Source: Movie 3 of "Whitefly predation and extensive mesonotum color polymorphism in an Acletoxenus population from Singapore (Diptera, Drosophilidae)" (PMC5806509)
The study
The authors observe a wild population of Acletoxenus cf. indicus (Drosophilidae) found with whiteflies (Aleurotrachelus trachoides) on chilli plants on a university campus. They describe its larvae, behaviour, life cycle and adult colour patterns.

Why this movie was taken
It is part of the description of larval behaviour. For the observations made off the plant, individuals were placed on whitefly-infested leaves under a dissection microscope and filmed with a Canon LEGRIA HF S30 camera. No genetic marker, stain or treatment is described; colours are natural. Single view, with text overlays. A label reads "1x speed" in the last frame; whether the whole file plays at that speed is not known. No clock or scale bar is visible in the two frames seen; third-instar larvae are 3–4 mm long, but the instar filmed is not stated. The first frame is very dark.

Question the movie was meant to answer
Does the larva move on the leaf, and if so, how does its body move, in which direction and how fast?

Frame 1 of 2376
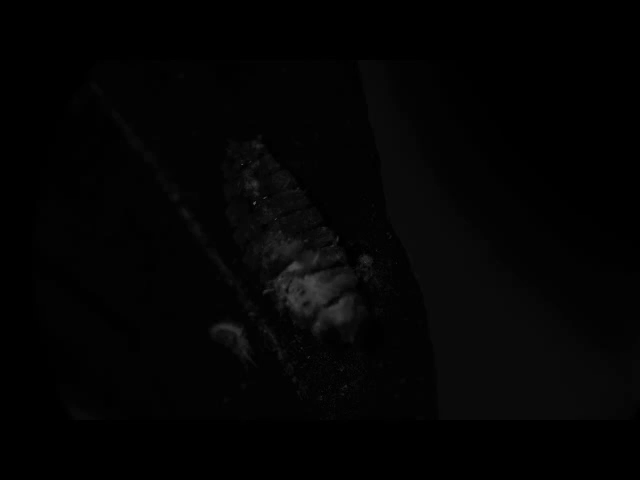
A legless fly larva, Acletoxenus cf. indicus, lies on a leaf beside what looks like a vein, in the habitat where its whitefly prey feed on sap. Its body is a soft, fluid-filled tube divided into segments, seen here as a row of transverse folds. Fly larvae in general crawl by using that fluid as a skeleton: segmental muscles contract in sequence, pressurised fluid extends the neighbouring segments, and ventral pads or sticky secretions hold the substrate between steps. For a predator of nearly immobile whitefly nymphs, slow travel may be enough to reach the next meal. The movie asks whether this larva uses such a wave, which way it runs, and how far each cycle carries the body.

At this moment the segments are distinct and the body is fairly straight. The blunter, much paler end is probably the head: in the authors' companion films of feeding, it is the whitened end of an Acletoxenus larva that stabs a whitefly. The longer, darker taper would then be the tail. The whitening is probably wax and prey remains stuck to the cuticle, since those films' captions say emptied whitefly cases are glued on with mucus. Fine powder on the leaf nearby is probably also wax, and the pale curved object across the vein may be a whitefly or its cast skin. One frame cannot show whether the larva is resting or mid-stride.

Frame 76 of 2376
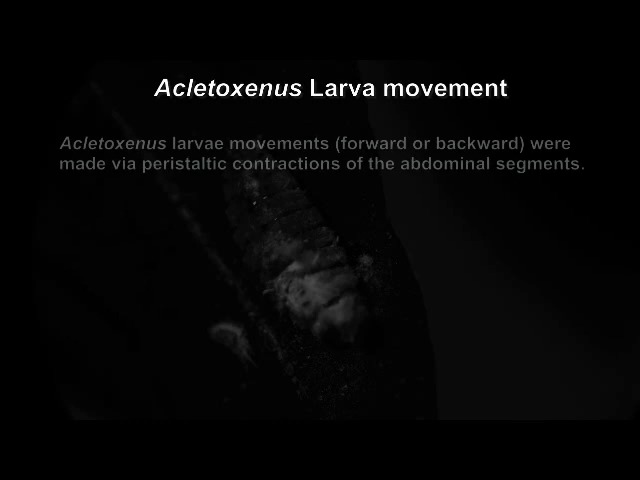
The larva shows no movement here: its segment folds, both body ends and the wax powder beside it keep the same positions throughout. This may not be true rest, because the scene could be a still image held behind the titles, so it says nothing yet about how often the larva pauses.

The authors' caption now says that Acletoxenus larvae move forward or backward by peristaltic contractions of the abdominal segments. That is their conclusion, not something visible so far. In Drosophila larvae, a related fly, motor circuits in the ventral nerve cord activate neighbouring segments in turn. Waves running from tail to head drive forward crawling, and waves from head to tail drive backing up. Acletoxenus probably uses a similar arrangement, letting one set of segmental muscles serve both directions. When motion begins, the test will be whether shortening passes from fold to fold and which way it travels relative to the body's displacement.

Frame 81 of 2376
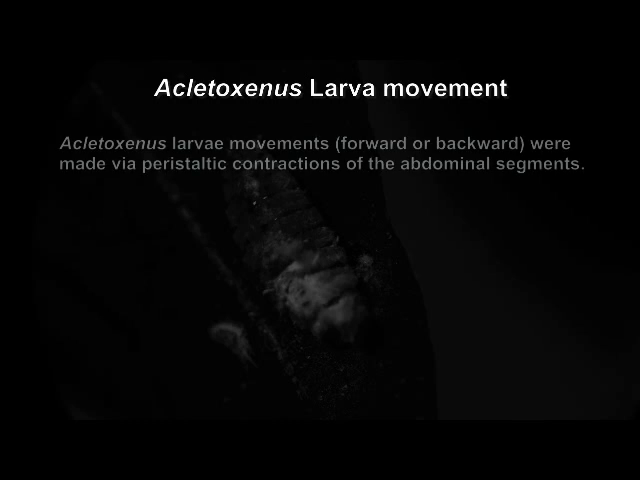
The larva still shows no movement: its segment folds, its pale blunt end and the wax beside it keep their places relative to the leaf vein, and no fold shortens or widens. The only change is in the overlaid caption and picture brightness, not in the animal.

Five frames are probably only a fraction of a second at ordinary video rates. In Drosophila larvae, one crawling wave usually takes about a second or longer, so a slow larva could look still over such a short stretch even between or during strides. This interval therefore cannot separate a resting larva from a held image, and it neither supports nor weakens the peristalsis the authors describe.

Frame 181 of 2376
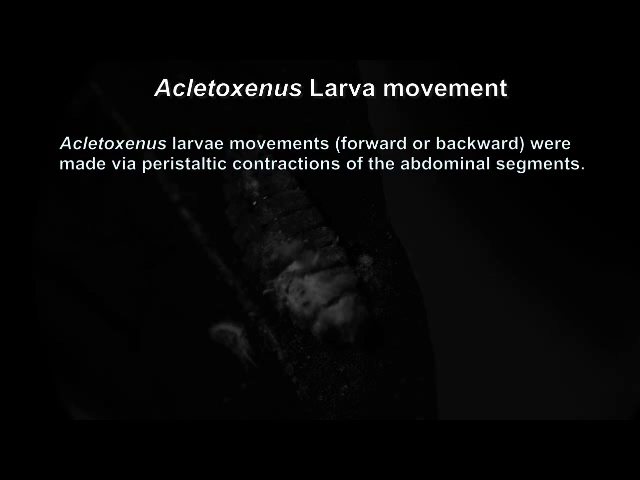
The larva still does not move. Its segment folds, pale blunt end and the wax clump beside it keep their places against the vein and leaf edge, so no contraction wave crosses the abdomen.

This longer stretch is more telling than the last: 100 frames would be roughly three to four seconds at ordinary video rates, enough for one or more crawling waves in a Drosophila larva. If this is live footage at normal speed, the larva is not striding. Yet a living, resting fly larva often shows small head or gut movements, and none can be made out in this dim view, so a still image held behind the caption remains the likelier reading. Either way, the interval does not test the authors' peristalsis.

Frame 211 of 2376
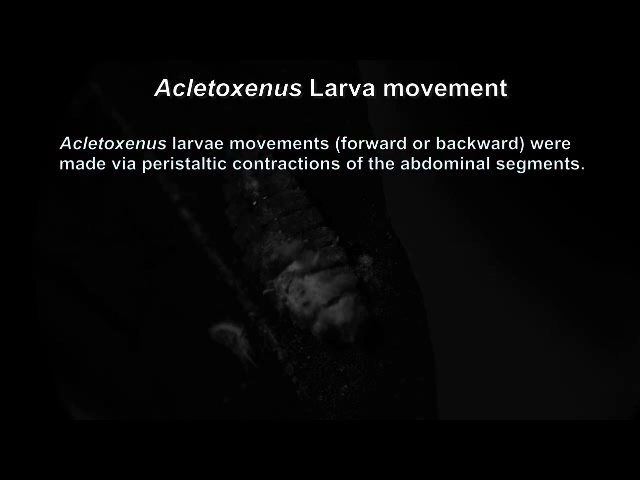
The larva again stays put: its segment folds, pale blunt end and adjacent wax hold the same places against the vein, and the pale object across the vein, perhaps a whitefly or cast skin, does not shift either. No segment shortens, so no peristaltic wave begins in these 30 frames, about a second at ordinary video rates.

This adds little beyond lengthening the stillness. A larva gripping the leaf between strides would keep its ends fixed, but its body wall would probably still shift slightly as the gut churned or the head probed. The lack of even that fits a held title image better than a pause, though the dimness could hide small movements. The authors' account of forward and backward crawling therefore remains untested, and these frames should not be counted as resting time when judging the larva's speed.

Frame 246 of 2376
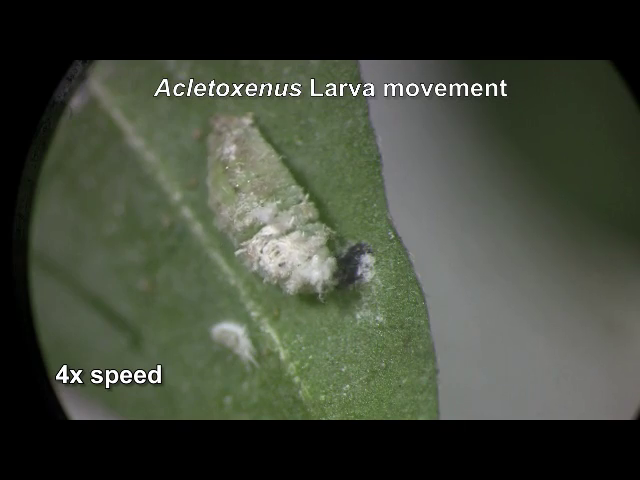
The larva is crawling backward, tail first, and a wave of contraction can be followed along it from the head. Against fixed marks on the leaf, the dark-pitted waxy segments near the head slide tailward first, half-way through their step by about frame 221. The pale patch and mid-body follow almost with them, the hind segments by about 225, and the tail tip only by about 230. At the labelled 4x speed and 30 frames per second, the step takes a little over a second to reach the tail. A second stride starts between frames 233 and 241, when the head end is suddenly drawn in and the crease between its last waxy folds closes. By the end the head end has travelled about a fifth of a body length, rather more than the tail.

Segmental muscles probably shorten in turn from head to tail, each freeing its segment and pushing body fluid toward the tail. In Drosophila, waves in this direction drive backing up, so this is the first visible support for the authors' peristalsis, with strides about two seconds apart.

The pale front end looks like clumped wax. The "wax clump" beside it is a dark, wax-dusted body fixed to the leaf, probably a whitefly nymph.

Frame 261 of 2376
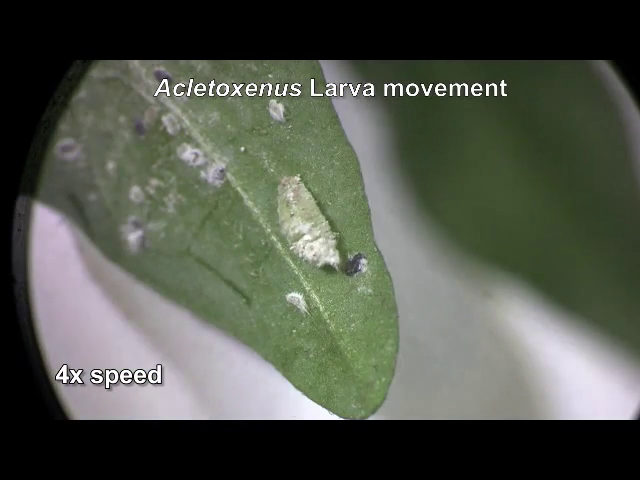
The larva keeps backing away, tail first, and this stride shows the two ends moving in turn. The magnification drops sharply here, so I judge movement against the two whitefly bodies fixed to the leaf. By that measure the tail reaches out by about a seventh of a body length between frames 249 and 253, while the waxy head stays beside the dark nymph. By frame 261 the head has drawn clear of it and the body is back near its starting length. Probably fluid pressure extended the hind segments as one wave reached the tail, then the anterior muscles contracted to begin the next. This fits the head-to-tail order just seen, though too few frames follow the wave fold by fold here and the zoom could hide a cut.

The head has been next to the dark nymph, but no stabbing or loss of its contents is visible. The wider view reveals more wax-ringed bodies clustered along the midrib, probably whitefly nymphs or empty cases. The larva moves roughly toward them, but with its mouth facing away, so this is not an approach to prey in the usual sense.

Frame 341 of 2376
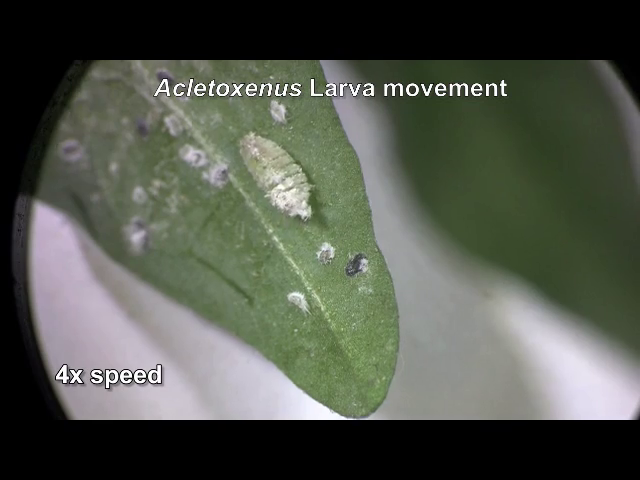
The larva keeps crawling backward by repeated steps, moving both ends a little over half a body length along the leaf while its overall length returns nearly to where it began. At the labelled 4x speed and 30 frames per second, that is roughly 11 seconds of real time. The tail advances in pulses about three seconds apart, each gaining roughly a sixth of a body length. Trunk segments move almost together and the tail about a second and a half after them. In the last full stride, after frame 313, the waxy segments and mid-body clearly lead the hind segments, which fits a head-to-tail wave, although the repeating cycle makes order harder to judge in the others.

The head lets go of something as it leaves. A wax-ringed whitefly body appears at its narrow tip by about frame 285 and stays fixed to the leaf. The front stretches thin and remains applied to it until about frame 297 as the trunk backs off, then springs clear by 301. Mouth hooks were perhaps still holding it, but neither hooks nor feeding are resolved.

The larva also steers: from frame 314 its tail swings toward the midrib, probably through stronger muscle contraction on that side.

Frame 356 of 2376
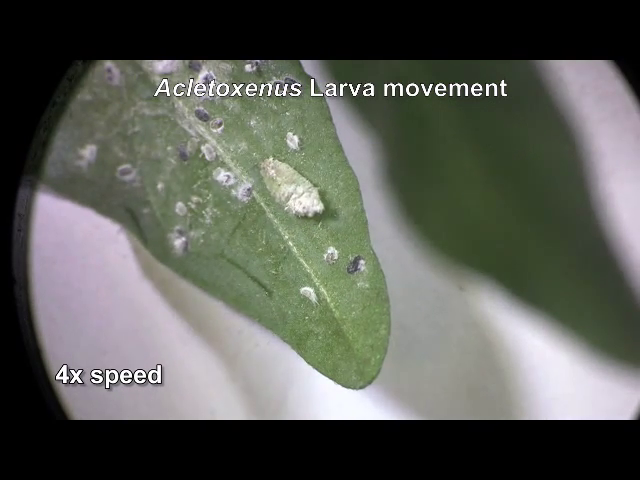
The larva pulls in its head end while the tail holds its place. Measured against the fixed whitefly bodies, because the view widens again, the waxy front withdraws by about an eighth of a body length. Most of that comes between frames 349 and 351, a fraction of a second of real time at 4x and 30 frames per second. The tail stays level with the same patch of midrib, so the body shortens by roughly a tenth and looks stouter toward the head.

Longitudinal muscles in the first segments probably contracted, displacing fluid and soft tissue tailward while the hind segments gripped the leaf. Backward strides earlier in the movie also began at the head, so this could be the start of another. It could equally be the larva drawing its head off the leaf before reorienting, and because the tail has not stepped by frame 356 the two cannot be separated.

More wax-ringed whitefly bodies appear along the midrib beyond the larva's tail. Nothing suggests feeding during this withdrawal.

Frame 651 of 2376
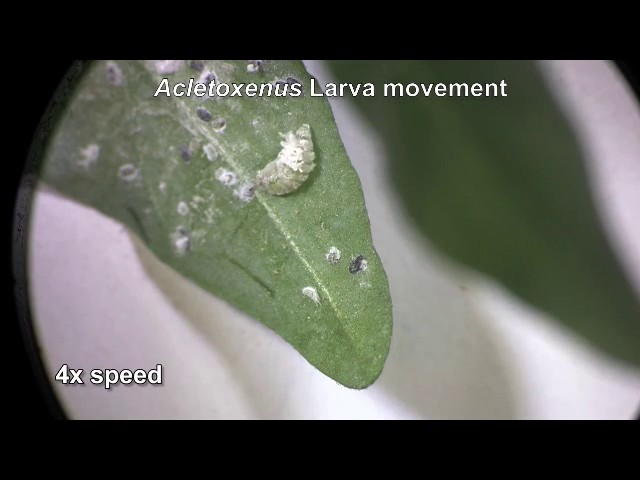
The larva stops travelling and searches with its head, sweeping the waxy front through more than a body length while the tail shifts only about a quarter as far. At 4x and 30 frames per second, this takes about 39 seconds. The head first curls toward the leaf margin, extends a bare, narrow tip by frame 437 and shortens again by about 509. It then swings toward the leaf base until the body forms a C by 651. The tail meanwhile backs up to the nearest whitefly body on the midrib, which it reaches by about frame 601.

Longitudinal muscles on the concave flank of the front segments probably shorten more than those opposite, as in Drosophila head sweeps, where anterior segments contract on one side [PMC3156121]. The caption of the authors' companion film says these larvae raise and swing the anterior end from side to side and stab prey they touch.

From about frame 585 the waxy flank touches a white whitefly body or case near the margin, and after 630 the sweep passes over it. No stabbing or emptying is resolved. The contact at the midrib is made by the tail, so it is unlikely to be feeding.

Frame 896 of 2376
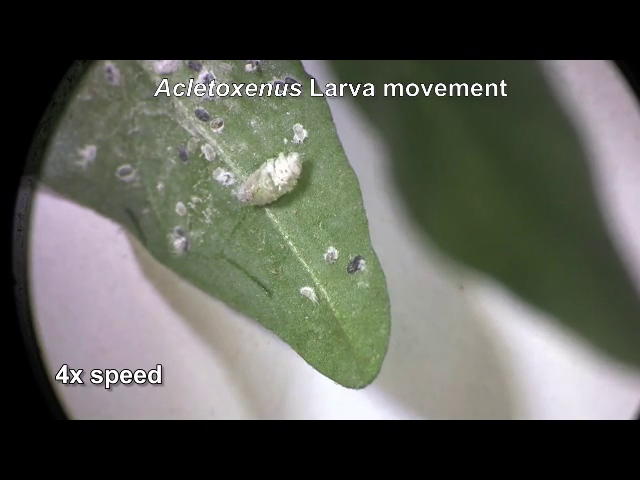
The larva's sweep shifts a whitefly body, after which it reaches head first to the leaf margin and then reverses. As the waxy flank pulls away between about frames 657 and 693, the white case near the margin comes with it for about a seventh of a body length, turns, and stays where it is dropped, leaving a small fragment behind. The case had probably caught in the larva's sticky wax coat, although a pull by the mouth is not excluded.

The C-shaped body then straightens, the bare head tip extends to the leaf edge by about frame 741, and by 814 the tail has followed by roughly a fifth of a body length, leaving the midrib whitefly. From 651 this takes about 22 seconds at 4x and 30 frames per second.

Between frames 813 and 837 the head end is drawn in by about a quarter of a body length while the tail stays put. Only then does the tail step back, reaching the midrib whitefly by about 853 and covering it by 896. This head-then-tail order matches the earlier backward strides. Meeting the margin may have triggered the reversal. The tail, not the mouth, lies on the midrib whitefly, so feeding there is unlikely.

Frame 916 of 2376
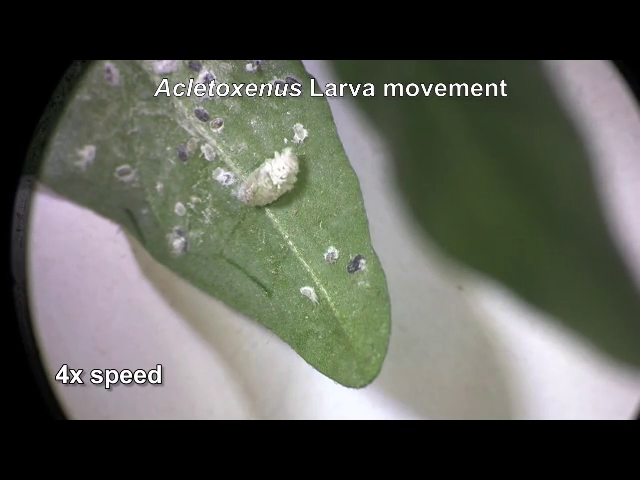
The larva holds its tail in place on the midrib and bends its head end sideways, toward the leaf base. The waxy tip shifts by about a tenth of a body length, mostly by frame 909, and then nearly stops, coming no closer to the displaced white case near the margin. The body becomes slightly curved, with its outer flank rounded, while the tail stays at the same point. At 4x and 30 frames per second, the whole interval lasts under three seconds.

Longitudinal muscles on the concave side of the front segments probably shortened more than those opposite, with the anchored hind body as a pivot. The broad shadow beneath the front suggests the head is raised, so this resembles the start of the earlier search sweep on a smaller scale. The tail has not moved and no wave crosses the body, so it is not a crawling step. The head touches no whitefly in this interval, so there is no feeding to look for.

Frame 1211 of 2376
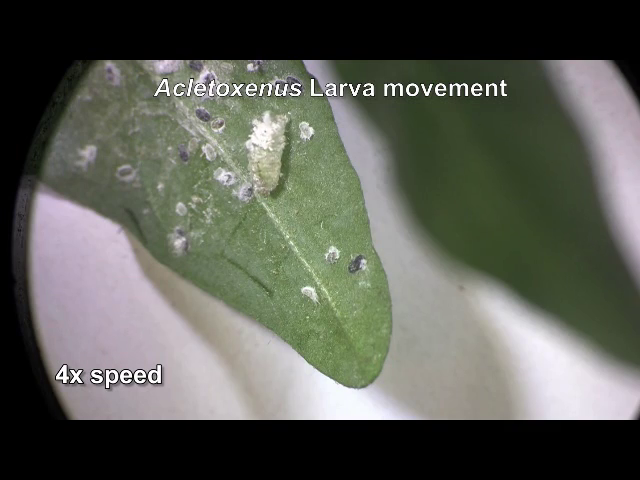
The larva turns, crawls head first toward the leaf base and probes the white case it had shifted earlier. At 4x and 30 frames per second, the interval lasts about 39 seconds. The head swings toward the leaf base, making the body a short, strongly curved C by frame 1014. The tail is not a fixed pivot, because it slides toward the leaf tip by 965.

The body then straightens and lengthens by about a quarter. A bare, narrow tip, probably the pseudocephalon that carries the mouth hooks, emerges from the wax by about frame 1049. It bends toward the case, touches it from about 1113 to 1137, a little over three seconds, and withdraws by 1145. The case slides by almost a tenth of a body length during this contact, so the head pushes or pulls it. The larva then leaves it on the leaf, perhaps because it is already empty, though its contents cannot be judged.

From frame 1014 to 1211 the head gains more than a third of a body length and the tail follows by about a fifth. This is forward travel, probably by fluid-driven extension of the front before the rear is drawn after it, but no tail-to-head wave is resolved. The tail's departure uncovers a dark, wax-ringed whitefly body by 1063.

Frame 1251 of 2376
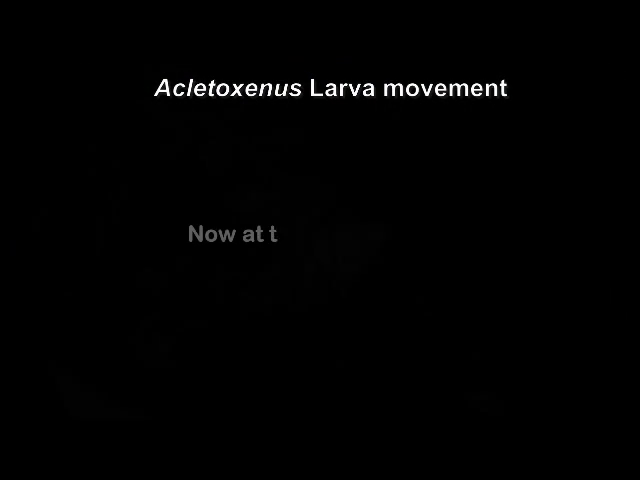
The larva is still exploring with its head when this sequence ends. Between about frames 1213 and 1224, a second or two of real time at 4x and 30 frames per second, the bare head tip swings from the side of the white case and reaches toward the leaf base by about a twentieth of a body length. The tail may follow slightly, but that is near the limit of what can be judged. Fluid pressure probably extends the front as part of the same forward travel, though no contraction wave crosses the folds.

The picture then fades out and a new caption starts, so the larva's behaviour cannot be followed further. So far it has shown backward strides with a head-to-tail order, head sweeps and head-first travel. That supports the authors' two directions and, for backing, their peristaltic mechanism. The forward wave has yet to be seen. If a wave lasts about a second, as in Drosophila, 4x playback squeezes it into roughly eight frames; slower playback would test the order of segment contraction better.

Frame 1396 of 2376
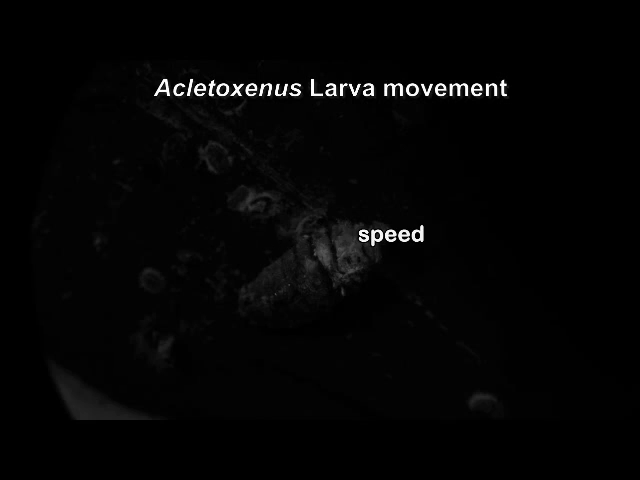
The larva shows no movement here: from frame 1275 to 1392, its segment creases, waxy front and both body ends hold their places against the midrib and the wax-ringed whitefly bodies. That would be about four seconds at 30 frames per second, long enough for several crawling waves in a Drosophila larva. As with the opening titles, this is a still image held behind the caption, with nothing changing from frame to frame, so it should not count as rest or as gripping between strides.

The caption announces real-speed footage, which should spread each contraction over about four times as many frames as the 4x sequence. That gives a better chance of seeing whether shortening passes from crease to crease, and whether it starts at the tail for forward steps as it did at the head for backward ones. The deep creases between the waxy front segments should make the best landmarks, because wax moves with the cuticle beneath it.

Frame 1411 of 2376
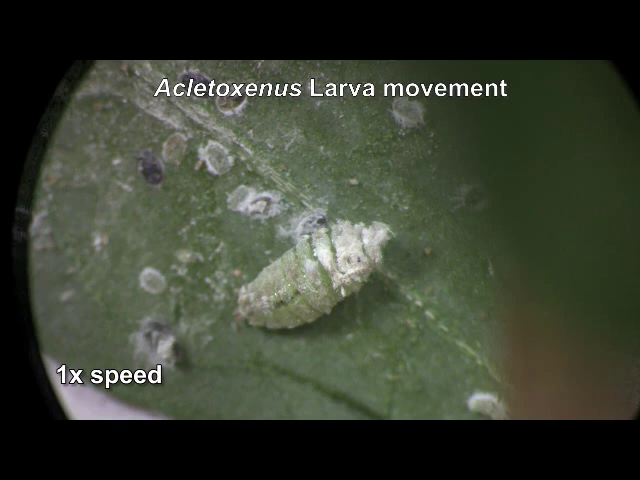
The larva shows no movement yet at real speed. Its waxy front segments, the deep creases between them and both body ends keep their places against the whitefly body on the midrib. This pose matches the one behind the caption, which supports the held-image reading. The bright view covers only a few frames, at most about a tenth of a second at 30 frames per second, far shorter than a crawling wave in Drosophila. It therefore cannot separate a pause from the start of a stride.

The clearer view shows wax packed onto the head half but split by bare creases, as if flexible folds between the segments stay free to close and open. The coat probably comes from prey, because the companion film's caption says emptied whitefly cases are glued on with mucus. The authors call it camouflage; in zopherid beetles a debris coat reduces detection and attack by ants [PMC12302502], but its effect here is not tested. The tail half has a thinner coat, and a dark streak there may be gut contents seen through the cuticle.

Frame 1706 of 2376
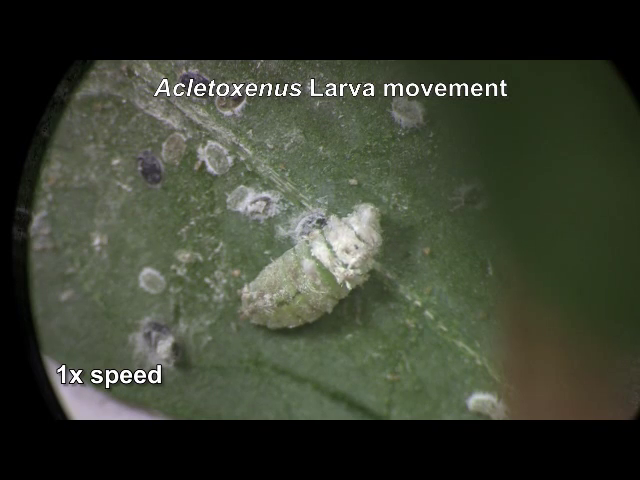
The larva swings its head rather than crawls, moving the waxy front one way and then back past its starting direction while the thinly coated tail keeps nearly the same grip on the leaf. At 1x and 30 frames per second, the first swing, away from the whitefly at its flank, takes up to five seconds. The return, mostly between frames 1608 and 1706, takes about three and carries the waxy tip about a fifth of a body length. A dark-centred whitefly lies out of focus ahead, less than a body length from the head, and the tip does not reach it.

The bending is concentrated in the first waxy folds: their crease gapes on the whitefly side by frame 1559, then closes there as the tip swings back. Longitudinal muscles on one flank probably shortened, then those opposite, while body fluid kept the segments stiff. No contraction passes along the body, so real speed does not yet show peristalsis.

This matches the authors' description of larvae searching by swinging the anterior end from side to side, and resembles head sweeps in Drosophila, in which anterior segments contract on one side [PMC3156121]. Whether the larva senses the whitefly ahead cannot be told.

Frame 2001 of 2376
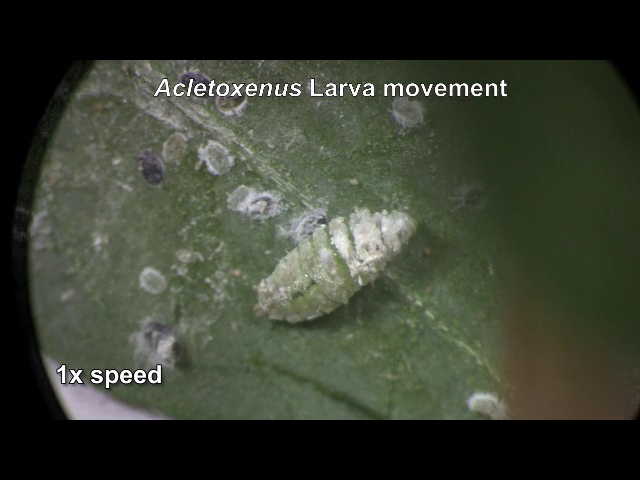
The larva now takes a slow forward step, and its parts move in tail-to-head order, the mirror of the backward strides seen at 4x. Measured against fixed whitefly bodies, the thinly coated tail draws in first, by nearly a tenth of a body length, reaching half of that at about frame 1805. The gut streak and waxy segments reach their half-way points at about 1850 and the pale spot on mid-body at about 1870. The head tip then reaches out, mostly between 1853 and 1903, for a total gain of about a fifth. The trunk ends about a tenth of a body length farther on, after about 10 seconds at 1x and 30 frames per second. The step itself takes roughly four seconds, and the forward shift about two seconds to pass from tail to front.

Segmental muscles probably contracted first at the tail and then in turn toward the head, pushing fluid into the front. That is the order Drosophila uses for forward crawling, though contraction of single folds is still not resolved.

The reach also includes head steering: the waxy folds gape on the whitefly side by frame 1952 as the tip bends away, then the tip partly straightens by 2001, nearer to the dark-centred whitefly ahead.

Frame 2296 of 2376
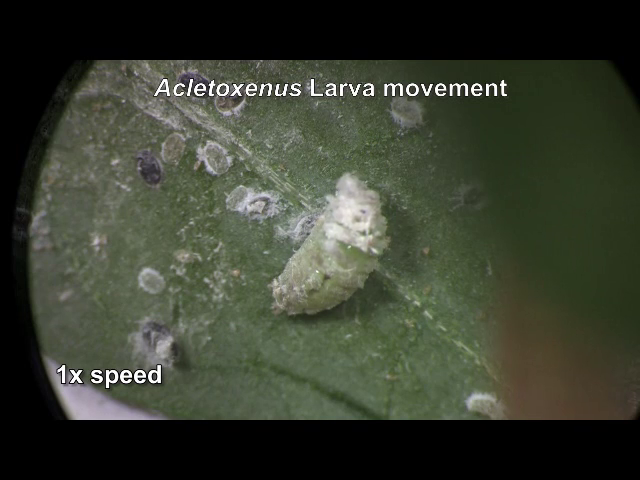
The larva takes a second forward step while curling its head toward the whitefly-side flank. The tail draws in first, by almost a tenth of a body length, mostly between frames 2081 and 2129. The gut streak and pale mid-body spot follow about a second and a half later, mostly between 2145 and 2209, and move headward by about a tenth. This repeats the tail-to-head order of the previous step, so it strengthens the case for a forward peristaltic wave, although single folds are not followed.

Meanwhile the waxy front turns more than 45 degrees from its starting direction. Over about 10 seconds at 1x and 30 frames per second, the head tip travels nearly half a body length, fastest between frames 2099 and 2149. The creases between waxy segments close on the inner flank, where longitudinal muscles probably contracted more than those opposite. The tip blurs late in the swing, perhaps because the head is raised from the leaf, as the authors describe for searching larvae. The fluid pushed forward by the step therefore goes into a turned front rather than a straight reach, and the body does not lengthen. The midrib whitefly meets the larva's flank, not its mouth, and nothing suggests feeding.

